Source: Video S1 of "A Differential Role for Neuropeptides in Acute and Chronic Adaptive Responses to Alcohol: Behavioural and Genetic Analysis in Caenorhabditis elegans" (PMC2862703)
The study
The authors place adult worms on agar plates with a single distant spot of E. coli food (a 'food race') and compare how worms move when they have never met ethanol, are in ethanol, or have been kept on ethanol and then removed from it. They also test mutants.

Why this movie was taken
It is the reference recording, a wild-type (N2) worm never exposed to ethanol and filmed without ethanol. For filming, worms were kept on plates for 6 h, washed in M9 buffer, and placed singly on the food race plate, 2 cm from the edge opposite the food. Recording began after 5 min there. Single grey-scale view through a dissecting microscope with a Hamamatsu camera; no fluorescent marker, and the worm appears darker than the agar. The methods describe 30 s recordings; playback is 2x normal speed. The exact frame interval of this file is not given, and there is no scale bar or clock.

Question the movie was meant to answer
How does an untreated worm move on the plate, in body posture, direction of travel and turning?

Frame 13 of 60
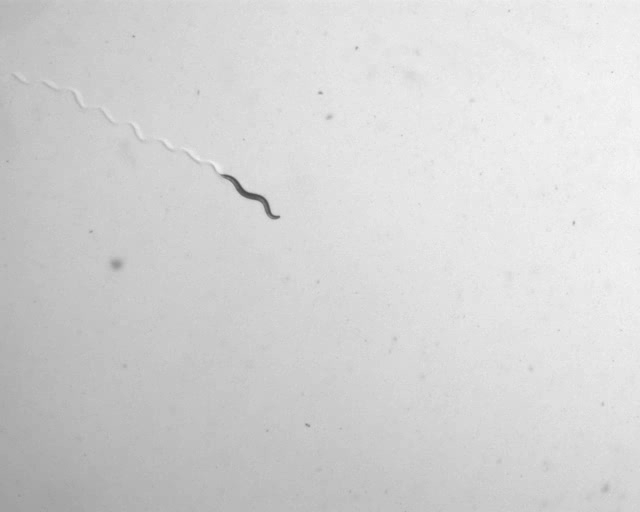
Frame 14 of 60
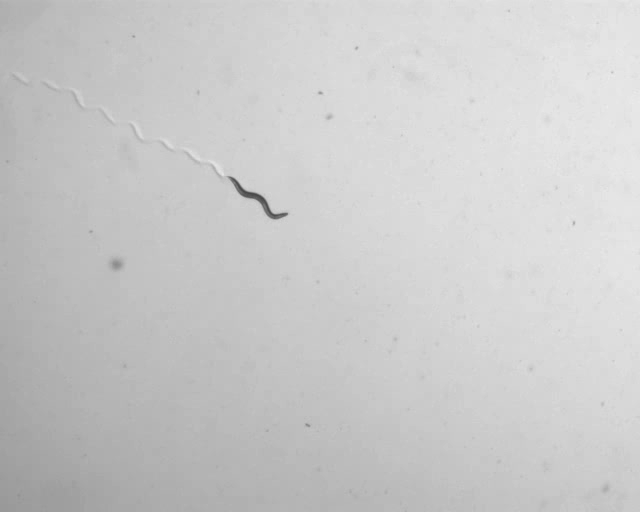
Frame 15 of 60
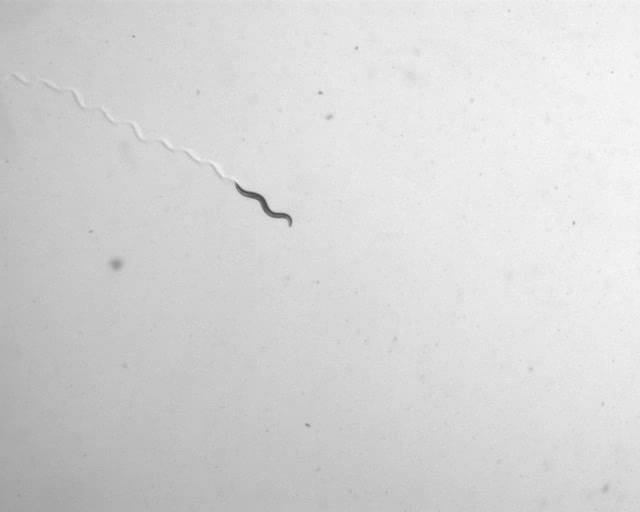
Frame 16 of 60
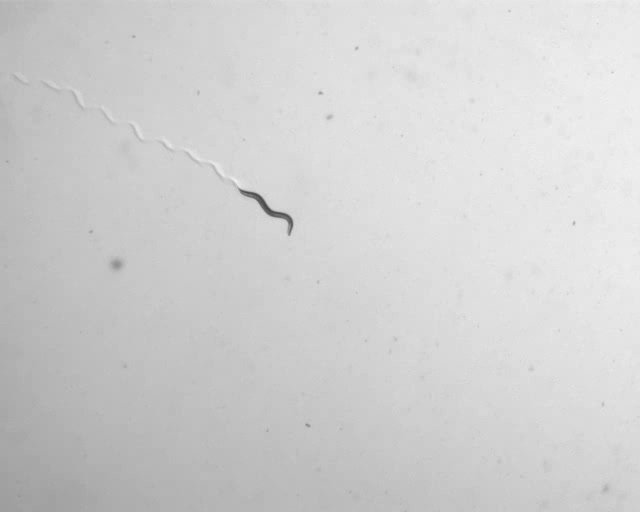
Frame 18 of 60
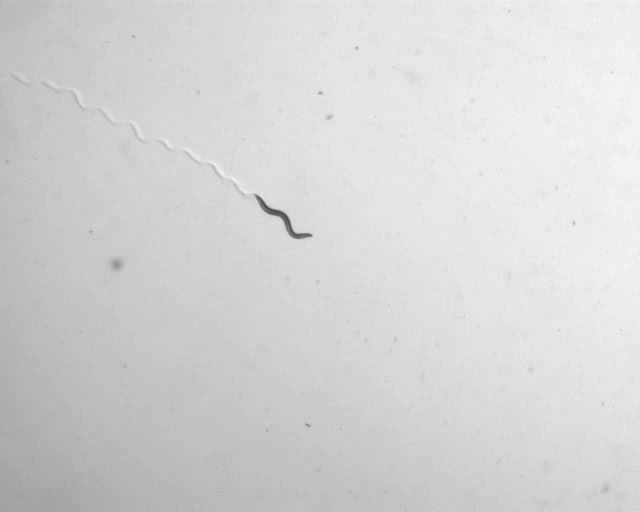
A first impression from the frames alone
The odd-frame long steps may be a twice-per-cycle speed pulse of the crawl, not uneven frame spacing. The notes put the long tail steps on odd frames down to uneven frame spacing, because a worm's own speed would be unlikely to match the frame count. The frames weaken that argument. From frame 7 to 23 each new head hook appears on an odd frame, alternating sides (7, 9, 11, 13, 15, 17, 19, 21, 23), so one half-cycle lasts almost exactly two frames. Undulatory thrust can fluctuate once per half-wave, and a crawl that surges at each head handover would then give long and short steps on alternate frames. Uneven spacing would also give this, since more time before odd frames makes the hooks appear there. The movie does not separate the two here. The later frames, as summarised, also show odd-frame long steps in the reversal and second run. That favours a timing artefact unless those phases also have two-frame half-cycles.

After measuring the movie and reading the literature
Worm's alternating steps come from uneven frame timing
The worm seems to lurch on every second frame, but two other worms with much slower bends show a similar alternation that skips at the same frame numbers, and lamp flicker in this movie points to unequal frame gaps, so most of the lurching comes from the recording and not from the animal.

No timestamps or full-rate original exist for these files, so the decisive test could not be run; the case rests on the other movies and on lamp flicker.

If a worm surged each time its head switched sides, its body would jump forward twice per bend cycle. The first reader saw jumps and head switches both fall on odd frames and asked whether the jumps are a real pulse. The pattern is real: local step order fits odd-long in 21 of 22 frames of the first run, 3 of 4 in the reversal and 16 of 16 in the second run. Head bend changes sign on every odd frame from 9 to 25 and 43 to 59. Because the half cycle is so near two frames, this movie's posture alone cannot settle the cause.

Two egl-3 worms can. In S7 a bend cycle lasts 18.9 frames and in S5 12.3, yet long and short steps alternate in 136 and 123 of 148 comparisons. The alternation skips a beat now and then; 11 of the 12 skips in S7 happen at the same frame number in S5. Long/short labels from one worm explain 68-70% of the step variation in the other, while bend phase explains 2% or less, and none of 148 shifts of the labels does as well. Different animals in different recordings have no way to share frame numbers, so in S5 and S7 the recording sets the rhythm.

Does this extend to S1? Lamp flicker provides a clock without the worm. Its phase advances unequally before odd and even frames in S1 (1 of 150 surrogates as strong) and S3 (0 of 150), but S8 fails this test (36 of 150). Flicker repeats too fast to give the absolute gap. With assumed 3:2 gaps, odd/even step ratios in S1 become 0.98, 0.86 and 1.11, good in run 1 and imperfect elsewhere.

Some results do not help. S5 flicker is uninformative, 14 of 25 S5 slips are not shared, and in short S3 stretches bend phase fits steps as well as parity or better. A true pulse of about 5% is borderline in S7 and absent in S5.

I conclude that uneven frame timing causes most of the alternation; how the recorder produced it is untested. Head switches falling on odd frames fit longer gaps before those frames plus a near two-frame half cycle (inference). The paper plots averages and counts and computes speed as distance over duration, so its averages are probably unaffected (inference), but step-by-step speed should not be read from the five tested movies as if frames were evenly spaced.

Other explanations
Twice-per-cycle crawl pulse as the main cause (about 3%): FOR, head handovers in S1 are about two frames apart in both runs, so S1 phase alone cannot separate the causes; S3 regressions fit 2phi at least as well as parity. AGAINST, S5/S7 slow cycles and shared slip frames, S1 and S3 flicker, S1 frames 1-25 regression (F 12.8 for parity given 2phi, 0.8 for 2phi given parity). | Small real pulse beneath the artefact (open): S7 pair-summed speed 2phi amplitude 0.194 px vs null 95% 0.182 (5.2% of mean); S5 0.237 vs 0.766, negative. Far below the 28-67% needed. | Midline noise (<1%): the alternation also shows in centroid positions and midlines. | Duplicate or spliced frames: none in S1, S3, S5, S8; one near-duplicate in S7, frame 2.

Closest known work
Nearest opened: PMC8560089 (passages): C. elegans bending is non-sinusoidal, slow bend and fast straightening in each half cycle. Same: a rhythm within each half cycle. Differs: bending rate and not crawl speed, and no frame timing. PMC2373883 (passages opened): per-frame worm speed depends on a set camera frame rate; no uneven-interval artefact in passages read. PMC8538866 and PMC12609218 (not opened; abstracts): mains-driven light flicker in video used for authentication or tamper detection, the same principle as my flicker clock. What is left as new: only a caution about these particular files, no biology.

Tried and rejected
Separating parity from bend phase within S1: leans to parity, but confounded by two-frame head half-cycles; whole-body phase in run 2 explains only 69% of posture and its 5.7 frames/cycle is not relied on. Circular long/short R2 values replaced by cross-movie labels. S8 flicker dropped as evidence after surrogates (36/150). First S8 midline tracking followed a plate blemish and was redone. 3:2 intervals chosen from step ratios, so not an independent test; reversal overcorrects to 0.86 and its lag-1 autocorrelation gets more negative (-0.24 to -0.43), run 2 stays at 1.11. Literature searches gave no direct match.

